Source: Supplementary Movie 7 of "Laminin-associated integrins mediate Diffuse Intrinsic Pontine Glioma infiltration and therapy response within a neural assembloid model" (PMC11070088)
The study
The authors ask which extracellular matrix proteins and integrin receptors matter for the adhesion, migration and therapy response of Diffuse Intrinsic Pontine Glioma (DIPG), a childhood brainstem tumour, using patient-derived cells in 2D culture and spheroids fused to human neural organoids.

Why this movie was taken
It belongs to a set of four comparing a scrambled shRNA control with knockdown of integrin α6, β1 or αV. This one shows a spheroid of SU-DIPG-XIII-FL cells (human, from a frontal lobe metastasis) carrying lentiviral shRNA against integrin β1, placed on tissue culture plastic coated with both laminin and fibronectin. Single panel, transmitted-light greyscale with no fluorescent marker; 20X objective in a live-cell incubator. The methods give one image every 10 or 20 min for 24 h; the 145 frames fit 10 min intervals, but no clock is printed. Scale bar 200 µm.

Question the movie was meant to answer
How does a spheroid with integrin β1 knocked down behave on this coated surface over a day, in its shape, its position and the cells at its edge?

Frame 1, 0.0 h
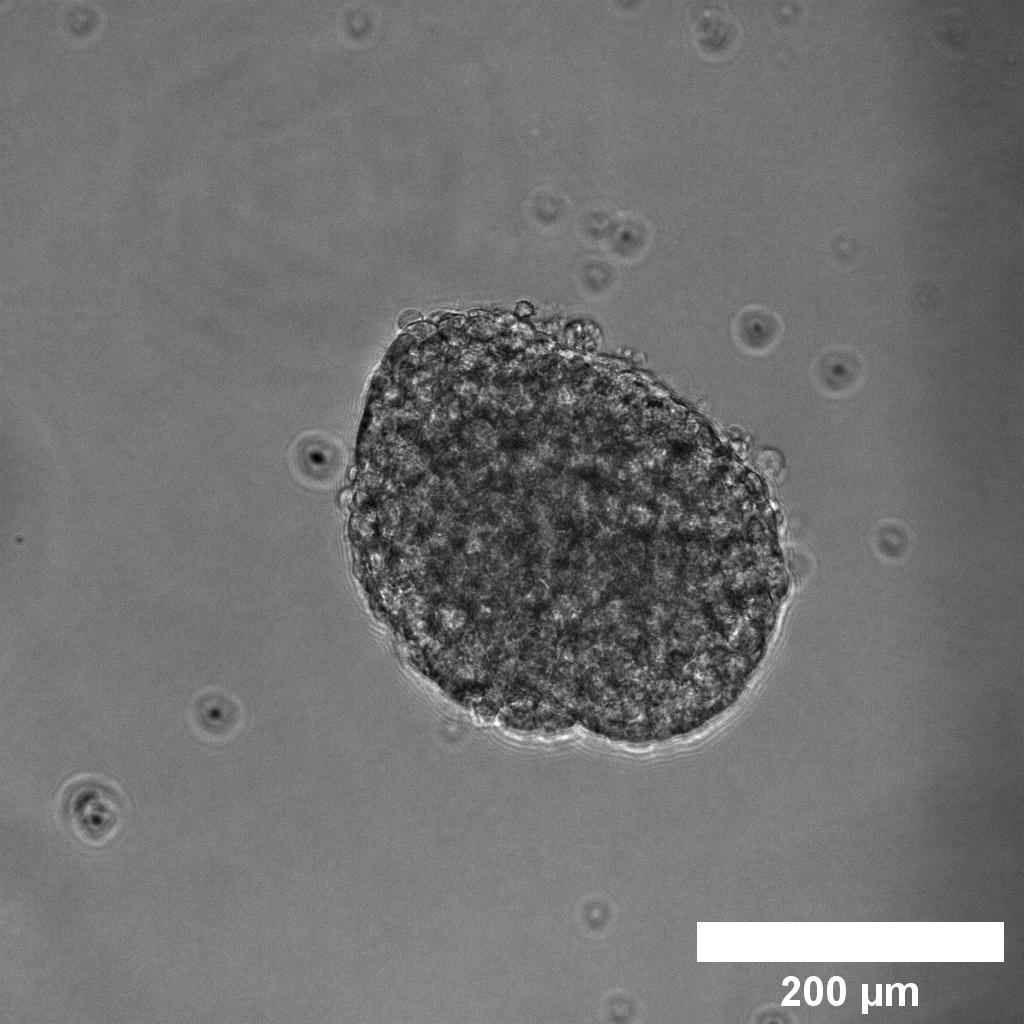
The tumour cells here are bound into a compact, slightly elongated spheroid, roughly 325 by 260 µm, resting over laminin and fibronectin but not yet visibly spreading on them. Cells in such a spheroid hold together through cell-cell adhesions, probably largely cadherins, and grip a matrix through integrins, αβ pairs that link it via talin to actin. When edge cells engage matrix, they normally flatten, extend actin-driven protrusions and pull outward, so a spheroid on a good substrate collapses into a spreading sheet or sends out single cells. β1 is the shared partner for the main laminin receptors (α3β1, α6β1) and for α5β1, the classic fibronectin receptor [PMC7037280], so its knockdown should weaken both routes. αV paired with other β subunits could still bind fibronectin, and shRNA may leave some β1, so the test is whether this residual adhesion supports attachment and migration.

At the start the mass is thick enough to look dark throughout, and its contour is mostly smooth, with a shallow notch suggesting an incompletely merged lobe. No cell reaches onto the substrate; a few rounded cells or blebs cling to the rim. The scattered round, out-of-focus bodies nearby are probably loose cells or debris lying at another height, also unspread. One frame cannot separate failed adhesion from adhesion that has not begun.

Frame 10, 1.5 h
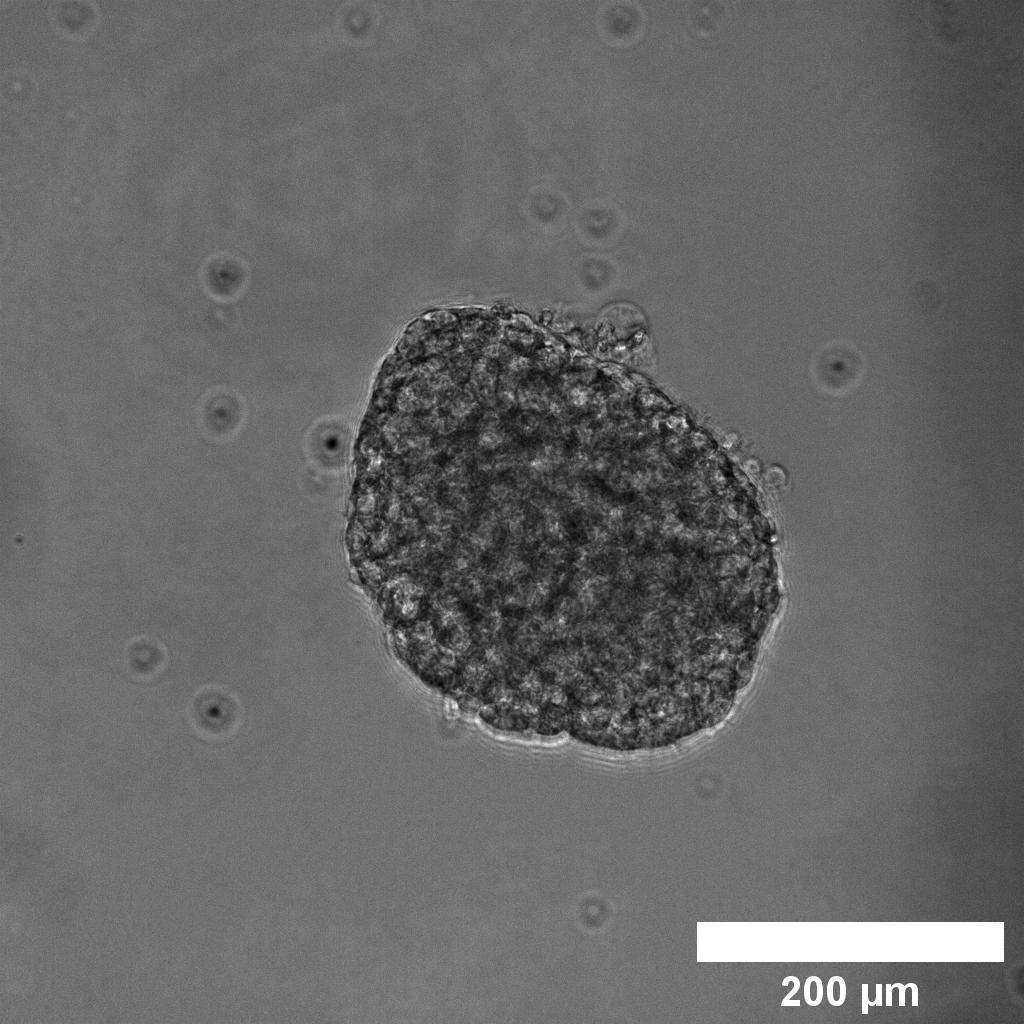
The β1-knockdown spheroid still shows no sign of spreading after 1.5 h: its cells stay packed in a thick, rounded mass with almost the same outline, and none flattens or extends a protrusion onto the laminin and fibronectin. The notch and several rim cells shift together around the edge by a few degrees, so the spheroid seems to turn slightly as one body. Firm integrin anchorage would resist such turning, so this suggests weak attachment, although tension between cells could also reshape the rim. Without the control, it could still simply be early.

At the rim, a clear, thin-walled balloon appears by about 0.5 h and persists beside a cluster of small, rounded bodies. It is probably a swollen membrane bleb on a dying or loosely held cell, rather than a migratory protrusion, because it bulges into the medium and does not flatten. Some loose bodies drift through while others stay in place, yet none spreads; staying put alone does not show integrin adhesion.

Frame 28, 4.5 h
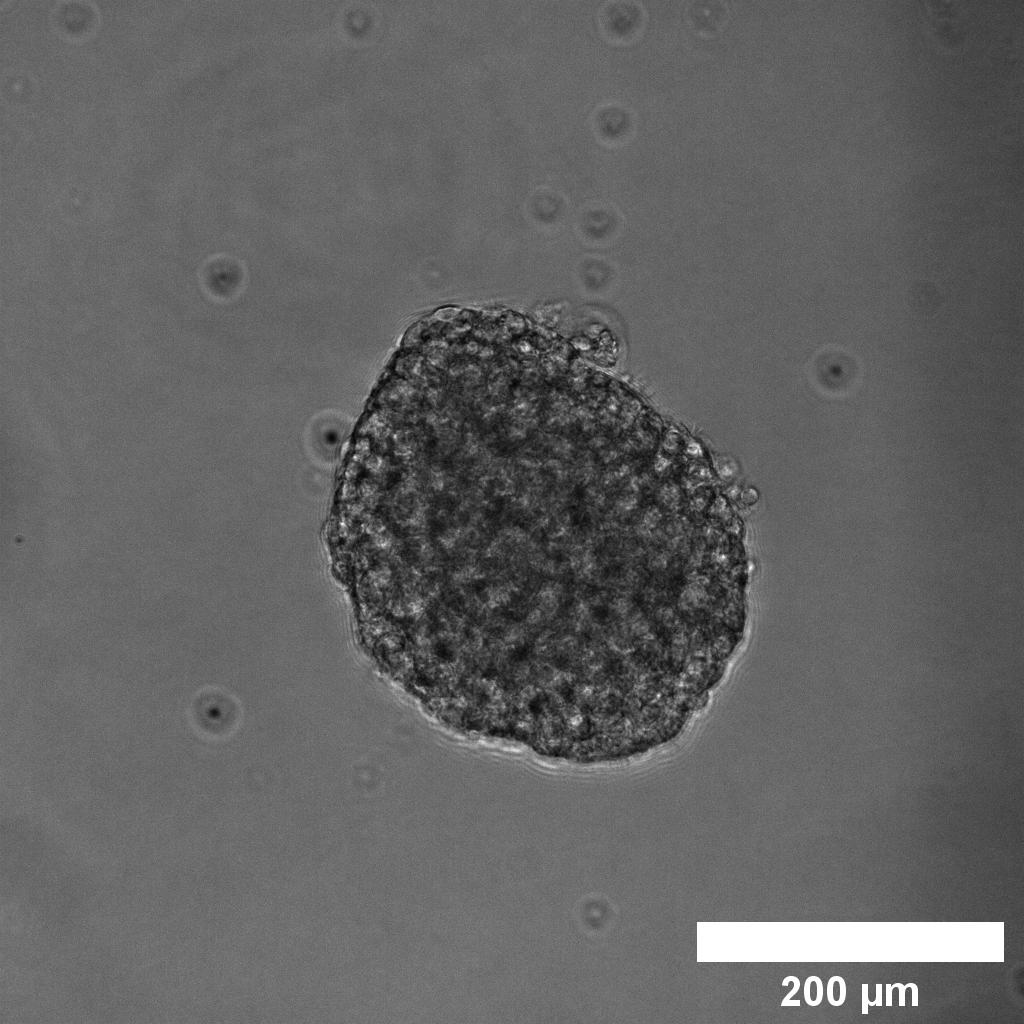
The β1-knockdown spheroid slides and turns as one body instead of spreading. Its centre creeps about 15 µm in three hours, nearly all of it after 2.5 h, while several loose bodies around it hold position, which rules out simple stage drift. The rim turns another 6-7° in the same, clockwise sense, all around the contour alike. Its footprint does not grow but shrinks by about 3%, mainly along the long axis, and the mass stays dark and thick, so cell-cell cohesion still outweighs any pull from the matrix. The slow movement fits a weakly held or free mass nudged by the medium, but hidden cells beneath it could be crawling on residual β1 or on αV integrins.

Inside, the cell texture keeps changing while the core turns in step with the rim, so the cells are probably jostling within a body that moves as a unit. The small bodies beside the balloon gather into a tighter clump, while the balloon itself fades but persists. Very fine bristles now line part of the nearby rim. They could be filopodia or trapped debris, and none has become a broad, substrate-gripping protrusion.

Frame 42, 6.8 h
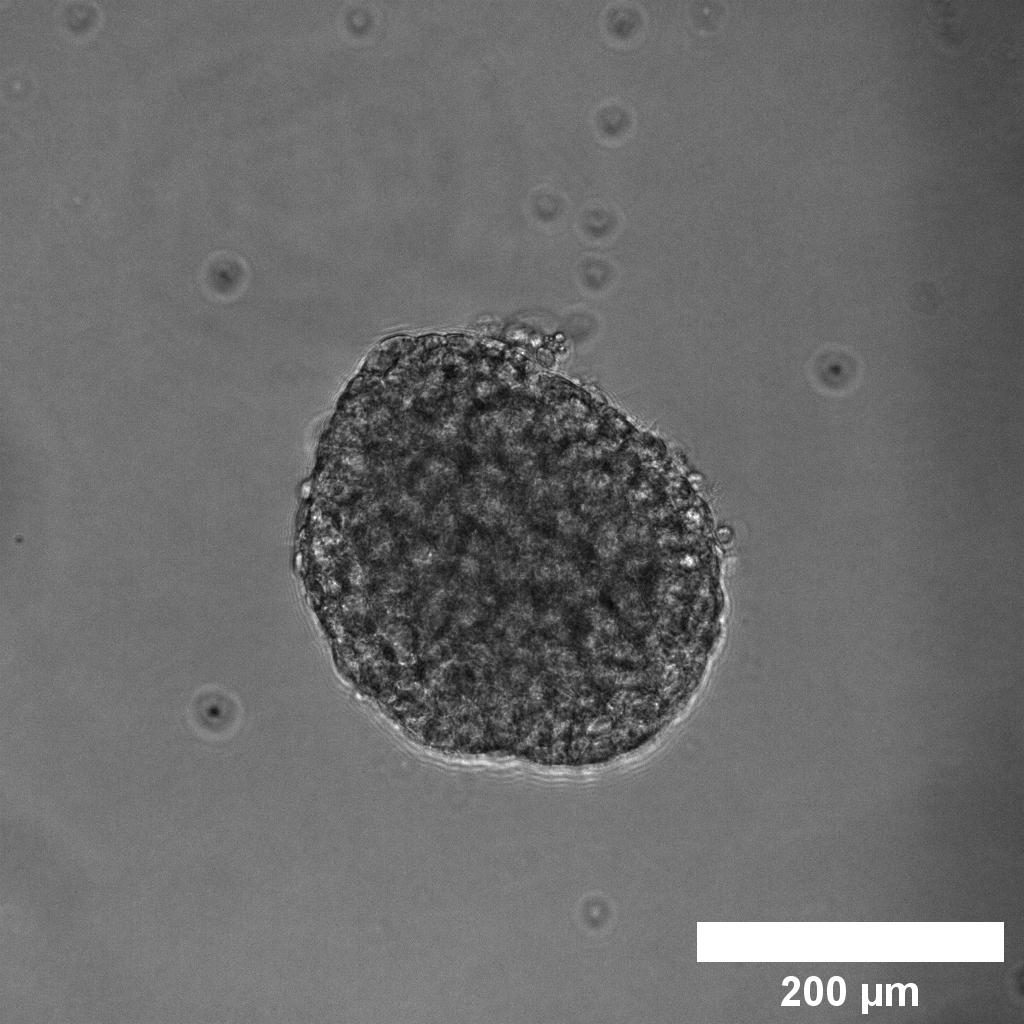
The β1-knockdown spheroid still fails to spread, but it reverses its turning. The slow clockwise turn continues to about 5.3 h, reaching some 14° from the start, and then gives way to an anticlockwise turn of about 7° by 6.8 h. Every part of the rim takes part, and the core turns with it, so the mass rotates flat as one rigid body. A free or weakly held body nudged by the medium could reverse like this, and so could a change in the balance of hidden crawling cells. The notch and single rounded bodies at the rim do not follow it exactly, probably because contour and surface bodies change independently.

The mass also moves faster, its centre shifting roughly 20 µm in just over two hours, nearly twice the earlier pace, and it slides across the position of a loose body that had lain beside it. Other loose bodies stay put, so bulk flow would have to act on the spheroid selectively.

Its long axis shortens only slightly, by about 4 µm, continuing a slow rounding that cell-cell adhesion and cortical actomyosin could drive by minimising the surface. The fine bristles remain, yet no edge cell flattens or leaves on the matrix.

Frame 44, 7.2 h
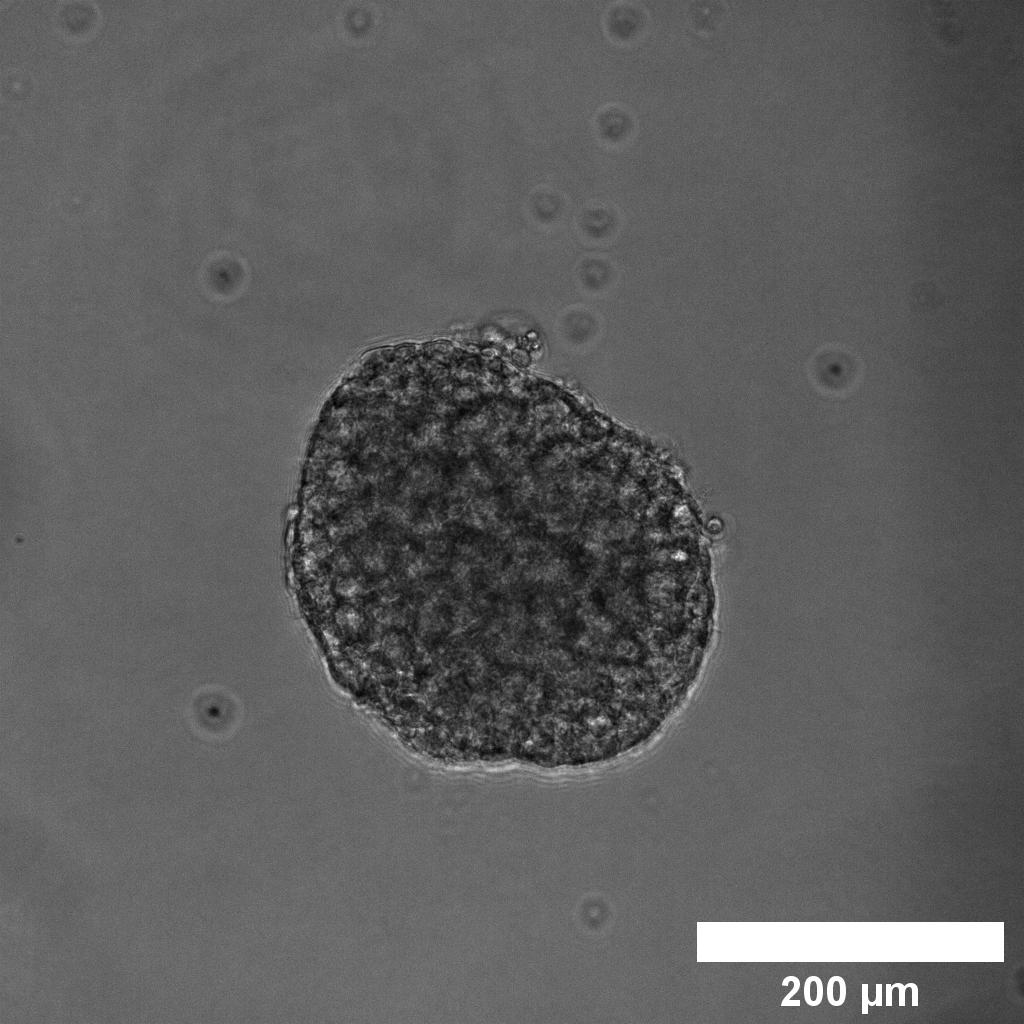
The β1-knockdown spheroid is still being carried as one cohesive body, with no spreading. Its centre moves another 7 µm in about 20 minutes, nearly all in the first half, so the drift comes in bursts rather than as a steady crawl. The mass turns about 3° further in the anticlockwise sense it adopted after 5.3 h, the same on all sides of the rim and including the balloon clump and the rounded cell beside the bristles. In-plane turning therefore continues to explain its rotation. Such freedom fits few load-bearing adhesions underneath, though crawling by hidden cells remains possible.

The loose body next to the balloon clump stays behind as the clump moves off, so the two were probably not joined. The rim between the clump and the bristles becomes slightly concave while the footprint stays about the same. Cortical tension or cell rearrangement could cause this, since the core and rim show no sign of rolling relative to each other. No edge cell flattens onto the matrix.

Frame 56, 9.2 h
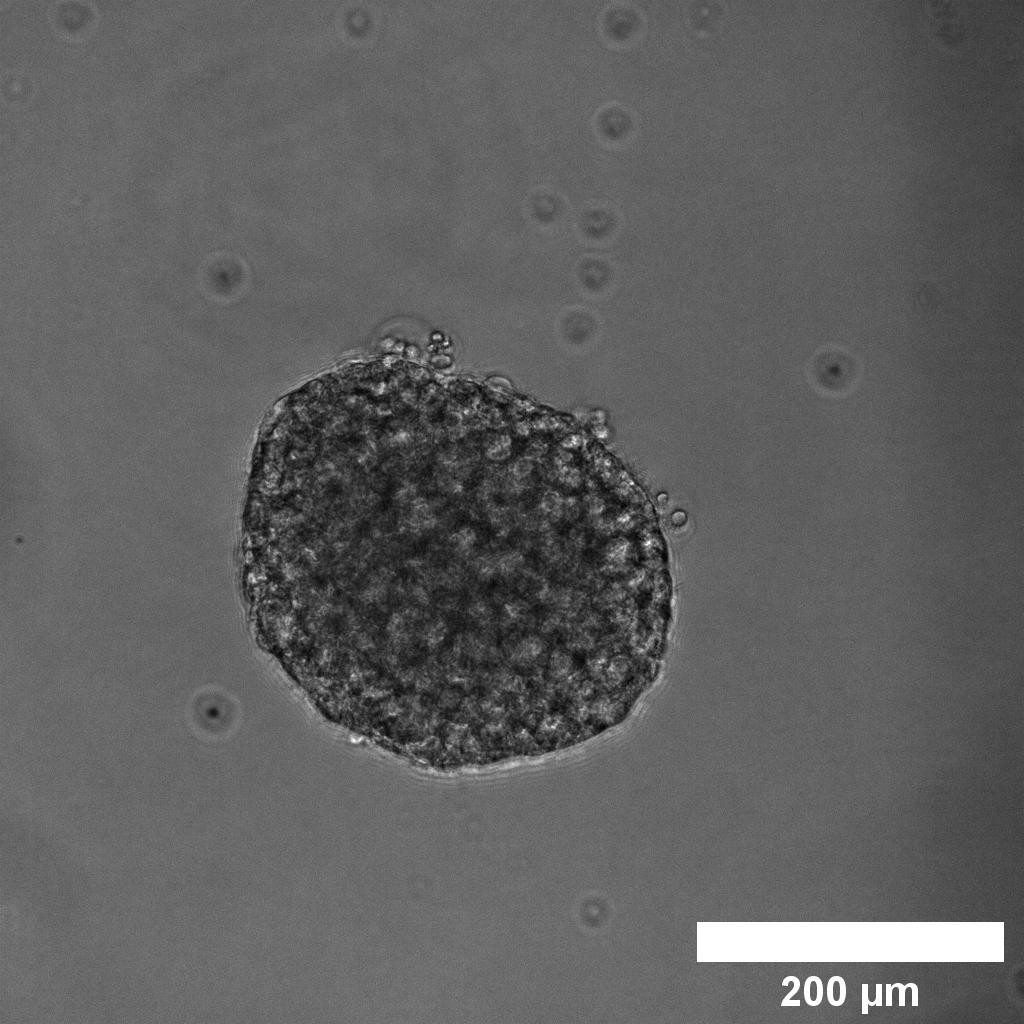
The β1-knockdown spheroid keeps travelling without spreading, its centre moving about 28-30 µm in two hours while nearby loose bodies hold still. This movement is more continuous than the bursts noted earlier, with a brief lull around 8.2-8.5 h. The footprint has not grown and no rim cell flattens onto laminin or fibronectin, so nine hours of contact make a simple early delay less likely. Cohesion still dominates, probably over weak residual adhesion.

The anticlockwise turn now runs at its fastest, about 13° over the two hours, interrupted by a brief step back near 8.3 h. All parts of the rim turn together and the core follows, as expected of a rigid body. The balloon clump keeps pace at roughly 12°, but the rounded rim cell beside the bristles lags at only about 4°, so that cell is probably tethered loosely and slips along the surface. From 7.5 h, round blebs or small cells emerge along the formerly bare rim between them, and a second small body appears beside that rounded cell. New blebbing or shedding of dying cells is the likelier cause, because the mass shows no rolling that would bring hidden bodies into profile. None grips the substrate, so these are not migrating leaders.

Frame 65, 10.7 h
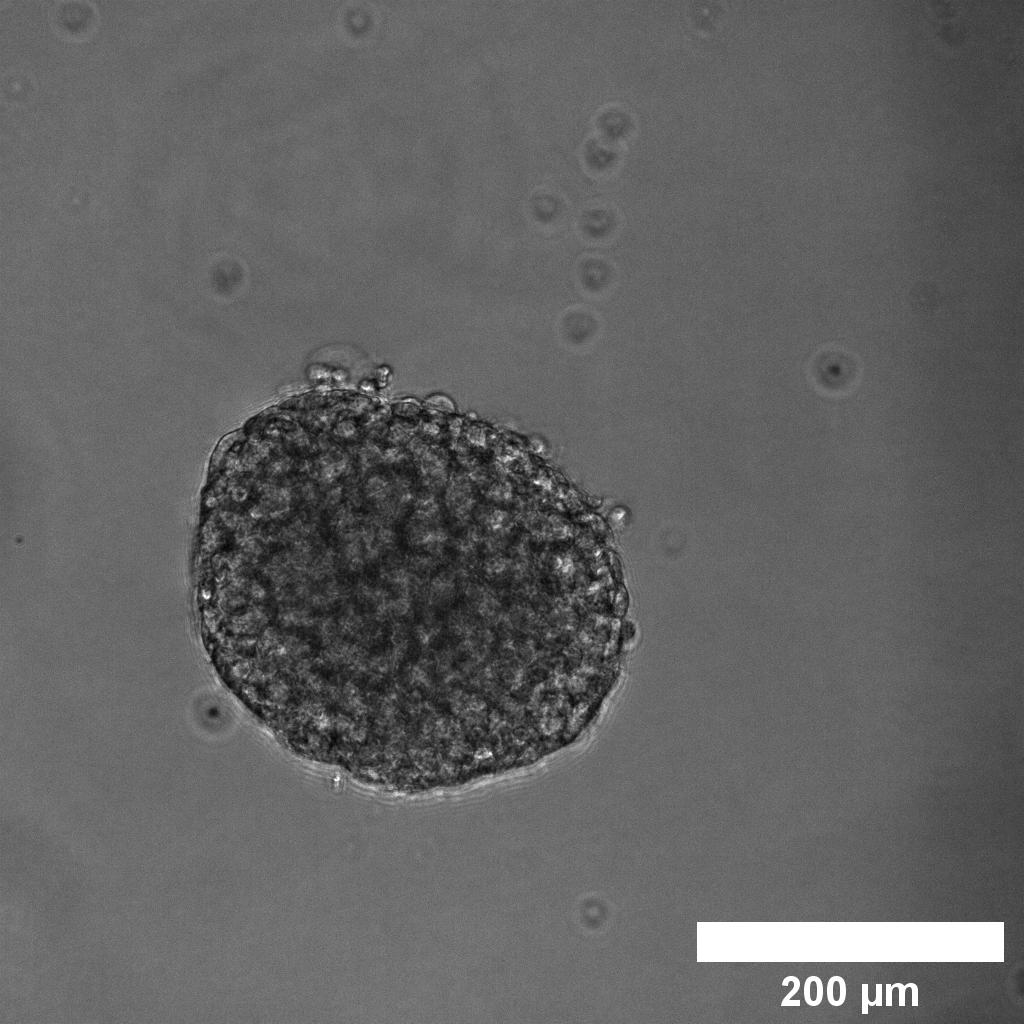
The β1-knockdown spheroid still moves as a cohesive body without spreading. Its centre travels about 35 µm in 1.5 h, quickly until about 9.8 h, then almost stalling and backing by a few micrometres from 10.0 to 10.3 h before resuming. The whole rim turns anticlockwise by about 10° to 10.3 h, with one brief reversal, and then swings back clockwise by about 3° in the last 20 minutes, for a net turn near 5°. The small bodies on the opposite edge swing farther, 9-10°, so they probably slip along the surface while the mass itself stays rigid. The footprint stays nearly constant and no cell crosses onto the matrix.

One loose body drifts nearly 90 µm, passing round a neighbour that stays fixed. This weakens my earlier argument against flow, since an unattached object can evidently move alone, though its course differs from the spheroid's. Hidden traction remains possible.

A dark, rounded body emerges at the trailing rim by 9.7 h, perhaps a dying cell being extruded. A faint body left behind there stays put, either uncovered or shed by the moving mass.

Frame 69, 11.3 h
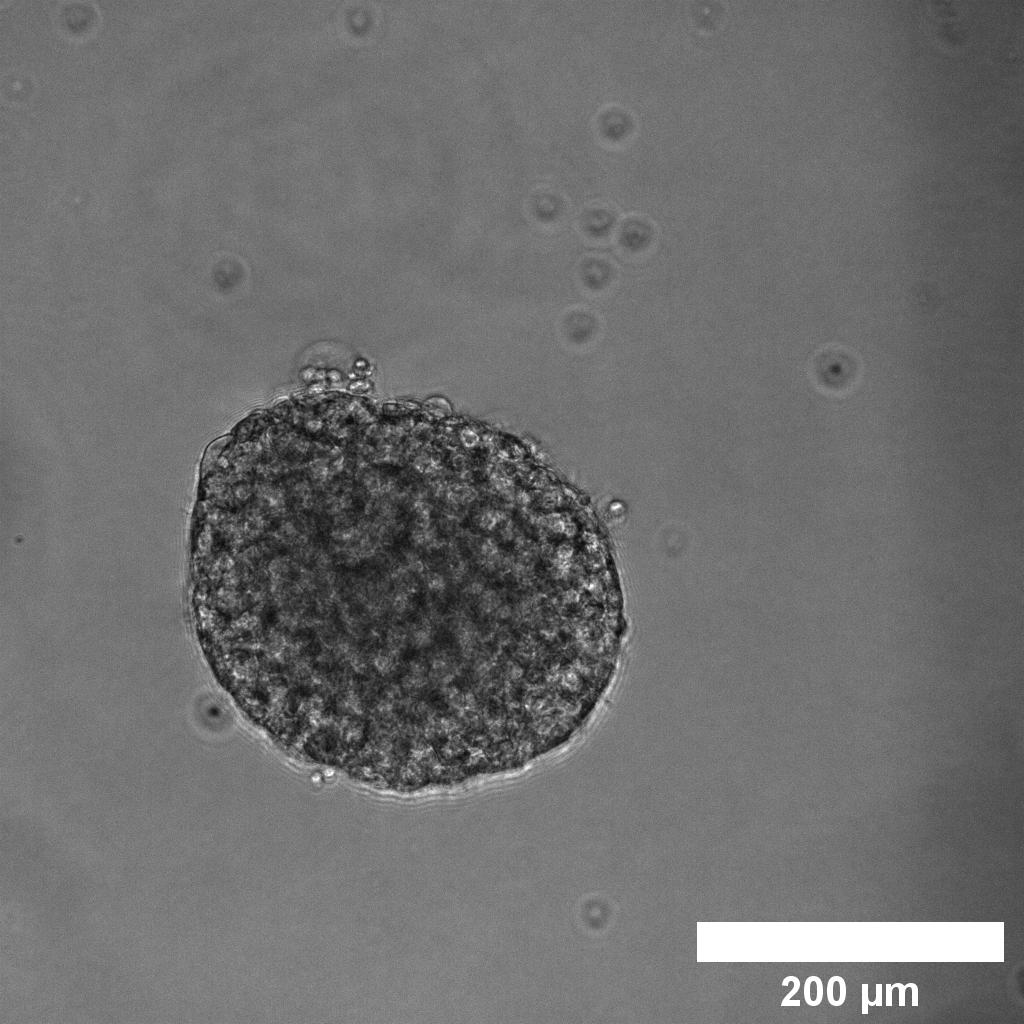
The β1-knockdown spheroid nearly stalls, its centre moving only about 3-4 µm in 40 minutes, against about 35 µm in the preceding 1.5 h, and it scarcely turns, by less than 1° net. The pause brings no broadening of the footprint and no flattened rim cell on the laminin or fibronectin, so slowing is not evidence of new adhesion. One loose body still drifts about 55 µm past fixed neighbours, fastest in the last 10 minutes, so its motion and the spheroid's are not closely coupled.

The surface keeps reorganising on this nearly still body. The balloon clump and the rounded rim cell turn by only 1-2°, while the small bodies on the opposite edge slip the other way, which points to local sliding of loosely held bodies. The dark body on the trailing rim sinks almost flush at 11.0 h but bulges out again by 11.2 h, so it stays attached. It is probably a rounded cell riding in and out of profile, and extrusion has not been completed. Small bodies beside the balloon draw together, mainly at the end, probably as loosely tethered blebs or dying cells rather than migrating ones.

